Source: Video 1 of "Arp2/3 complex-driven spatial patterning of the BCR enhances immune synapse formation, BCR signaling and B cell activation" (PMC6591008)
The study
The authors film mouse B cells touching live cells that display antigen on their surface, and ask how the actin cytoskeleton and the Arp2/3 complex, which nucleates branched actin, bear on the organisation and signalling of the B cell receptor.

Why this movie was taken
It is part of the basic description of the system, with no drug or knockdown. A20 D1.3 cells (a mouse B-lymphoma line with a receptor specific for hen egg lysozyme) were added to COS-7 cells expressing membrane-bound hen egg lysozyme. White is the fluorescent antigen on the COS-7 cell; the B cell itself is not labelled. The caption says the tag is GFP, while the related figure legend says HaloTag. Single panel, spinning disk confocal at the contact site between the two cells, one image every 12 s; the printed clock (min:s) runs from 00:00 to 14:48. No scale bar is visible in the frames supplied. The green line at the right edge is not explained.

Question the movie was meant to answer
How is antigen on the presenting cell distributed at the contact site over time after a B cell is added?

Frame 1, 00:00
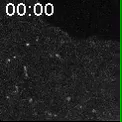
A COS-7 cell is acting here as a surrogate antigen-presenting cell: it carries fluorescent hen egg lysozyme anchored in its plasma membrane, where the protein can probably diffuse laterally. An A20 D1.3 B cell, whose receptor (BCR) binds lysozyme, is the unlabelled partner. From other work, a B cell probes such a surface with actin-driven protrusions, its BCRs bind antigen and gather with it into signalling microclusters, and actin flow then helps carry these inward until they merge into a central cluster of an immune synapse. Arp2/3 builds the branched actin thought to support this. Because only antigen is labelled, the movie reads out BCR activity indirectly, as antigen being captured and rearranged on the other cell's membrane.

At time zero the COS-7 cell shows no sign of organised capture. Its antigen forms a dim, fairly even sheet that ends at the cell's irregular margin, beyond which the field is dark. The few scattered bright spots and short rods probably reflect antigen in vesicles or in membrane folds or small protrusions of the COS-7 cell; very early BCR-bound clusters cannot be excluded, but they outline no contact zone. Whether a B cell is already touching cannot be told from this frame.

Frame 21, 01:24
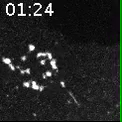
The B cell has engaged the COS-7 cell, and its BCRs are probably gathering lysozyme into microclusters and starting to drag them inward. By 00:12 short antigen rods and spots are scattered over a broad zone, and over the next half minute they brighten and become compact. By 01:24 the upper, lower and right-hand groups have all shifted toward the middle, and neighbours have joined into fewer, larger clusters around a still open centre. Convergence from several sides is hard to explain by free diffusion and fits actin-driven retrieval, though actin is not shown. Antigen between and beside the clusters looks depleted, consistent with local capture.

A thin antigen streak points outward from a cluster at the lower right from 01:12; it may lie along a B-cell protrusion or be a pulled strand of COS-7 membrane.

Correction: at least one rod present at 00:00 grew into a cluster in place, so contact had probably already begun.

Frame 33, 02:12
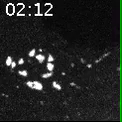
The B cell is now harvesting antigen from well outside the main contact and feeding it inward, while clusters already gathered merge in place. The outward antigen streak retreats toward the cluster group, becoming shorter and brighter, and by 02:12 has apparently joined the lower-right cluster. Other small spots farther out on that side also move inward, at least one slowing as it nears the group. This directed return favours capture along B-cell protrusions, with BCR-bound antigen probably carried by actin flow or by the protrusion's retraction, though neither is visible. A fresh streak, first seen at 01:48 still farther out, suggests that probing continues.

Within the main group, three lower clusters fuse into one elongated patch, and an upper arc absorbs its inner neighbour. Fusion leaves fewer, larger clusters, but the ring has tightened only slightly and its centre remains open, so a single central cluster has not formed.

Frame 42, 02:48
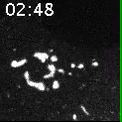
The B cell is still reeling in antigen from far beyond the contact while consolidating what it holds. The distant streak seen at 02:12 collapses into a compact spot by 02:36 and keeps moving inward. Another spot follows from still farther out, covering far more distance per frame than the ring clusters do. Several spots now lie in a rough line leading to the ring, which suggests a shared route, probably along one or a few B-cell protrusions; a membrane fold on the COS-7 cell could also align them.

In the ring, the upper pair fuses by 02:24, and by 02:48 the three left clusters have become one patch shifted toward the middle. The lower-left cluster has linked with the lower patch. On the right, a joined pair briefly narrows or separates before reconnecting, so some links may be loose. The centre remains open. Slower ring movement may reflect heavier BCR–antigen cargo or weaker actin drive. Below and to the right, a new antigen streak brightens and lengthens outside the contact, perhaps another capture site.

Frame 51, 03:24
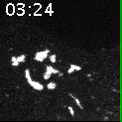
The B cell is now gathering antigen in transit, so some clusters fuse before they reach the ring. The outermost bright spot on the shared route covers most of the distance to its two leading neighbours by 03:00, and by 03:24 all three form one V-shaped patch. The leaders barely advance meanwhile, so trailing cargo probably catches up where transport stalls. A smaller spot joins the right-hand ring cluster as a side arm by 03:12, and fainter spots still approach from farther out.

The two antigen streaks below and to the right also travel toward the contact. One lengthens as its inner tip advances faster than its outer end, while the other stretches from a spot into a rod. This strengthens the reading that the new streak was a capture site; BCR-bound antigen is probably spread along protrusions, though pulled COS-7 membrane would look similar.

The ring itself reorganises only locally: the lower-right cluster moves toward the lower arc without joining it, and the left patch becomes lobed. The centre stays open while the total area of bright antigen grows by about a tenth, so at this stage the B cell is still adding antigen to the contact without yet gathering it centrally.

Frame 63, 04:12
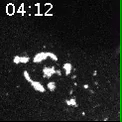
The B cell keeps importing antigen along its lower-right flank, and this cargo now compacts and fuses before reaching the ring. Both antigen streaks there shrink into spots by 03:48; the spots then converge and are one lobed cluster by 04:12, still well outside the ring. A more distant streak takes a similar course, moving inward quickly and rounding into a spot by 04:12. Shortening with directed travel fits BCR-bound antigen gathered as protrusions retract or actin flows inward, though pulled COS-7 membrane cannot be excluded.

The V-shaped patch also compacts and edges inward. Between it and the new cluster, small antigen spots appear along a curve and barely advance, perhaps marking the B cell's contact edge, where transport slows.

In the ring, the upper patch and its neighbour fuse into a continuous arc, and the left patch slides toward it without joining. The right-hand ring cluster draws in its arms and becomes ragged, possibly because the opposed membranes are uneven. Antigen is still not gathered into a single central cluster.

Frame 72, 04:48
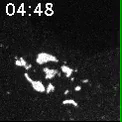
The B cell is compacting the antigen it already holds while still drawing in stragglers. At the lower-right flank the lobed cluster hardly moves, and the trailing spot catches up, reaching its outer edge by 04:36. By 04:48 they form one curved band, again placing fusion where transport stalls. Other spots also travel inward. The small ones along the curve merge and drift slowly, so that line is a zone of slower transport rather than a fixed barrier.

In the ring, the upper arc shortens into a thick patch with a tapered tail, and the lower arc gains bulk at its inner end as its tail thins. BCR–antigen complexes are probably being pulled together along each arc by actin, which is not shown. The left patch breaks into lobes and reaches toward the lower arc's tip.

With the V-shaped patch now forming the right flank, the ragged former right-hand cluster lies near the middle. It looks patchier and its side arm fades, perhaps because membrane there shifts in depth. Its neighbours have not yet joined it.

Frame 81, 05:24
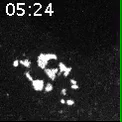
The B cell's contact is starting to close inward: BCR-bound antigen from the upper arc reaches the middle cluster for the first time. The arc's inner end thickens toward the middle while the cluster extends an arm to meet it. They are joined by a narrow bridge at 05:12 and still nearly touching at 05:24, flanking an antigen-poor gap. The right-flank patch edges closer, and the lower arc shortens its tail into a compact body. Contraction from several sides fits continued actin-driven pulling, though neither actin nor force is shown.

Not every link holds. The left patch separates into an outer spot and an inner lobe, perhaps because part stays anchored to COS-7 membrane while the rest is pulled. The curved band at the lower right splits in two by 05:00, so the fusion noted at 04:48 was only a loose, reversible association.

Nearer the right flank, two stragglers merge and a third draws up beside them. Few bright spots remain farther out, suggesting the peripheral supply is dwindling.

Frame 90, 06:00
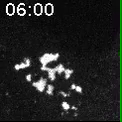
The B cell is knitting its separate antigen clusters into a connected network, more than shrinking the contact. The upper arc's bridge to the middle cluster re-forms by 05:36 and holds through 06:00, and by 05:48 the middle cluster's other arm reaches the right-flank patch, making a nearly closed loop around the antigen-poor gap. That patch is then stretched apart: its inner part stays with the middle cluster, while its outer part hangs on by a thin neck at most by 06:00. Opposing pulls, perhaps from B-cell actin against drag or anchorage in COS-7 membrane, would explain this.

Other links also turn over. The two left pieces rejoin, the lower cluster loses its tail as a separate spot while pushing a point toward the middle, and the split lower-right pair fuses and compacts. The lower-right clusters make no inward progress and even slip slightly outward, so transport there has stalled.

Antigen still arrives from outside, but only as a trickle: new faint spots appear beyond that flank at 05:48 and seem to move inward by 06:00. The total area of bright antigen has risen only about 5% since 04:12, so the B cell is now mostly rearranging what it has already captured.

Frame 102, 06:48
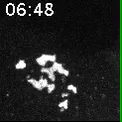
The B cell is still remodelling its BCR–antigen clusters into larger connected masses, by breaking and remaking links rather than by steady closure. The upper arc loses its bridge to the middle cluster by 06:12, then rejoins near its opposite end by 06:48, again almost enclosing the antigen-poor gap. The right-flank patch recovers its stretched neck by 06:12 and thickens into a continuous arm of the middle cluster. Below, the lower cluster recaptures its lost tail spot, touches its neighbour by 06:24 and is firmly linked to it by 06:36, forming one long band. Local actin pulling against uneven anchorage in COS-7 membrane probably drives this turnover, though neither is visible.

The left patch shortens mainly by drawing its inner end outward, so compaction there does not serve centralisation; its outer end may be anchored.

At the lower right, new stragglers travel in and join the lowest cluster by 06:36–06:48, confirming continued supply. The nearby pair edges inward and draws together, so the stall noted at 06:00 has eased for that pair. The lowest cluster stays nearly where it was, so transport along this flank is uneven.

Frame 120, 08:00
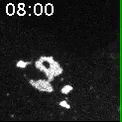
The B cell has consolidated most of its captured antigen into two masses and is starting to join them. The loop around the antigen-poor gap closes by 07:00 and, unlike earlier links, holds through 08:00. Its right-flank arm is then drawn into the body, so the ring thickens while the gap loses about a third of its area. Below, the lower band loses its internal notch by 07:36 and becomes one lens-shaped patch, which the ring's downward arm just reaches by 08:00. Continued actin-driven pulling on BCR-bound antigen probably drives this; the persistent gap may be where the membranes are poorly apposed.

Both large masses dim by about a tenth between 07:12 and 08:00, especially the lower one. The compact outlying clusters stay bright, but they are clipped at the top of the display range and could hide a similar loss. A local depth change or antigen uptake both remain possible. The grain that appears as the masses dim is image noise, so it says nothing about antigen spreading within them.

At the lower right, the small intermediate spot is absorbed by its inner neighbour by 07:36, which compacts and moves inward. The left patch extends a thin tail toward the ring while its body stays put, supporting the idea that it is anchored.

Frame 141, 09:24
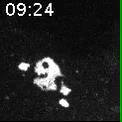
The B cell has now united its two largest antigen masses into one broad central cluster, the nearest thing yet to a single synaptic centre. The ring's downward arm forms a narrow neck with the lower patch by 08:12. The neck persists, then widens markedly by 09:24, and the cleft beside it narrows as the lower patch draws in its outer tip and moves closer. The joined mass holds about three quarters of the bright antigen area. Sustained actin-driven pulling on BCR-bound antigen probably drives this, though actin is unseen. The small gap in the ring shrinks but survives.

The left patch reaches almost to the ring at 08:48–09:00, then rounds up again without joining, ending slightly farther inward; its anchorage may be yielding. The two lower-right clusters remain separate, although the inner one gains a faint strand where a small spot had been.

The masses regain the brightness they had lost at 08:00 by 08:12, within one image, and dim again from about 09:00. Such quick recovery fits shifting membrane depth or focus better than antigen uptake.

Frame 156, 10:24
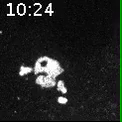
The B cell is holding its central BCR–antigen mass together and still pulling satellites toward it. A small antigen spot on the right flank moves inward in steps, pauses around 09:48–10:00, and by 10:24 has apparently joined the mass, where a pointed tip now projects.

The inner lower-right cluster turns its faint strand into a thick arm aimed at the centre: antigen shifts along it until the cluster is elongated and almost touches the lower lobe. The outer cluster follows a short way and rounds up. Directed stretching followed by shortening fits BCR-bound antigen under actin-driven pull, though actin is unseen.

The left patch extends an arm at 10:00, loses it by 10:12 and extends again by 10:24, without joining. Such repeated attempts suggest pulling that is intermittent or resisted by anchorage.

The lower lobe retracts its left tip and compacts, but the cleft and ring gap persist. The mass is therefore consolidating slowly, perhaps limited by uneven membrane contact.

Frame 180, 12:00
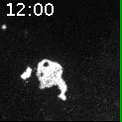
The B cell has now brought its lower-right satellites into the central BCR–antigen mass, leaving the left patch as the only large cluster still separate. The inner satellite touches the lower lobe by 10:48 and broadens against it, then a thin strand links it to the outer satellite by 11:12. The strand thickens and the junction with the mass widens, so by 12:00 all three form one body with a tapered tail. Relay-like joining of this kind fits BCR-bound antigen being drawn inward by actin, which remains unseen, along a shared route.

The mass also compacts: its right-hand tip is absorbed by 10:48, and the cleft closes at its outer end, shrinking to a small pit. The ring gap narrows too but remains. Uneven membrane contact therefore probably slowed closure at the cleft without blocking it.

The left patch withdraws its arm, rounds up, then stretches obliquely from 11:24 without joining, which still suggests anchorage or intermittent pull.

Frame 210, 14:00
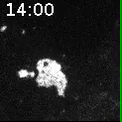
The B cell now holds most of its captured antigen in one central BCR–antigen mass and is remodelling that mass more than enlarging it. The former lower-right satellites are drawn further in: their narrow connection thickens from about 13:00, and by 14:00 they form a short, broad tail. Continued actin-driven pulling probably explains this, though actin is unseen.

The left patch still resists capture, although it reaches for the mass repeatedly. A thin strand spans the space at 12:36 and has beaded up by 12:48; the patch then loosens and sends out a faint arm around 13:12. By 13:24 a bead has come away from the patch and lies against the mass, but it rejoins the patch by 13:36 instead of being absorbed. A thin strand reaches the mass again at 13:48, and by 14:00 it has drawn back into a bead just short of it, while the patch body sits slightly farther out. Contact without absorption, and stretching without net inward movement, support anchorage or intermittent pull.

The ring gap opens to the outside at 13:00–13:12 and recloses by 13:24, while the pit disappears and returns beside a side notch. The mass dims around then and brightens again by 13:24, so shifting membrane contact or depth fits better than antigen loss. Distant spots do not converge, so little new antigen is arriving.

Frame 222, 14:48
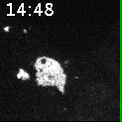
The B cell ends the movie with most of its captured antigen in one central BCR–antigen mass, which it is now reshaping rather than shrinking. The mass fills in its right-flank notch by 14:12, and its broad tail tapers and shortens, as expected if BCR-bound antigen there is still being drawn inward, probably by actin, which is unseen. Its outline becomes fuller while its area stays about the same, so antigen is being redistributed within the mass, with little net compaction.

The left patch fails to join again. Its bead, close to the mass at 14:00, rejoins the patch by 14:12, and the patch then pulls back into a compact, lobed cluster, leaving a wider space. The stretched antigen has therefore recoiled outward, which fits an anchored outer end or slackening inward pull.

The ring gap stays open and widens slightly, and the pit also remains. Rather than being merely slow to close, these may be sites of poor membrane contact that exclude BCR–antigen complexes. No distant spot reaches the mass, so centralisation is nearly complete but has left one outlier.

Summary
B cells use BCRs to capture antigen from another cell's membrane and, from other work, actin to concentrate it. Here lysozyme moves on the COS-7 cell; the B cell, its BCRs and actin are unlabelled, so their roles are inferred.

At 00:00 antigen was a dim sheet with scattered spots and rods. By 01:24 it had gathered into bright microclusters converging from several sides. From about 01:12 to 06:48 the B cell also drew in antigen from well outside the main contact, probably along protrusions, as streaks that shortened into spots and often fused where transport stalled (03:24, 04:12). Capture came mostly first: by 04:12 the area of bright antigen was about 85% of its late value, and later changes were mainly rearrangement. Between 05:12 and 07:00 the clusters joined, separated and rejoined, probably because pulling met uneven resistance. An upper ring and a lower patch then joined from about 08:00 and formed one broad mass by 09:24. Lower-right satellites merged with it by 12:00. At 14:48 this mass held almost nine tenths of the bright antigen area, with one left patch still separate.

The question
Antigen goes from diffuse, to many scattered microclusters, to fewer merged patches, and finally to one central mass with a satellite. The frames at 00:00, 01:24, 06:00, 09:24 and 14:48 show this sequence, and the streaks moving inward at 02:12–04:12 show that distant antigen contributes. The largest cluster held about a fifth of the bright area at 04:12, about 70% at 08:24 and almost 90% from 11:12. Later work in this system calls a central cluster formed when over 90% of clustered antigen lies in one or two large clusters at the synapse centre (PMC8076898). The two largest here hold about 99% from 11:12, although one of them lies to the side.

The movie answers the question clearly for this contact. It is one contact, without a scale bar, and the bright clusters are saturated, so areas can be compared but antigen amounts cannot. Four control contacts in a companion recording go through the same sequence, so the pattern is not peculiar to this cell. Contact had probably begun before 00:00. The movie does not show BCR position, signalling or actin, so it cannot establish what drives the movement. In a companion recording with Arp2/3 inhibited, antigen streaks at one contact stay extended for minutes and do not gather, which fits a role for branched actin in the retraction seen here.

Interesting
1. The central mass keeps a small antigen-poor hole from 07:00 to 14:48, apart from a brief opening around 13:00–13:12. Smaller or briefer gaps also appear in control contacts. Poor membrane contact or an intruding protrusion could exclude BCR–antigen complexes. The hole is clear; its cause is uncertain. Label both membranes and image in 3D, or use correlative electron microscopy.

2. The left patch repeatedly stretches toward the mass and recoils (09:00, 10:12, 14:12), and a bead that reaches the mass at 13:24 returns to the patch. It may be anchored to COS-7 structures or pulled intermittently; I am moderately confident that something resists. Image actin in each cell, then cut the strand with a laser or disrupt COS-7 actin alone.

3. The antigen sheet beside the contact loses nearly half its brightness by about 05:00, as capture levels off, and then fades slowly; a corner farther away fades less over that time. This could be antigen drained into the contact, bleaching or a change in membrane depth. The uneven loss makes uniform bleaching alone unlikely, but confidence is moderate. Image a COS-7 cell without a B cell under the same light, and bleach a patch of sheet to measure how freely the antigen diffuses.

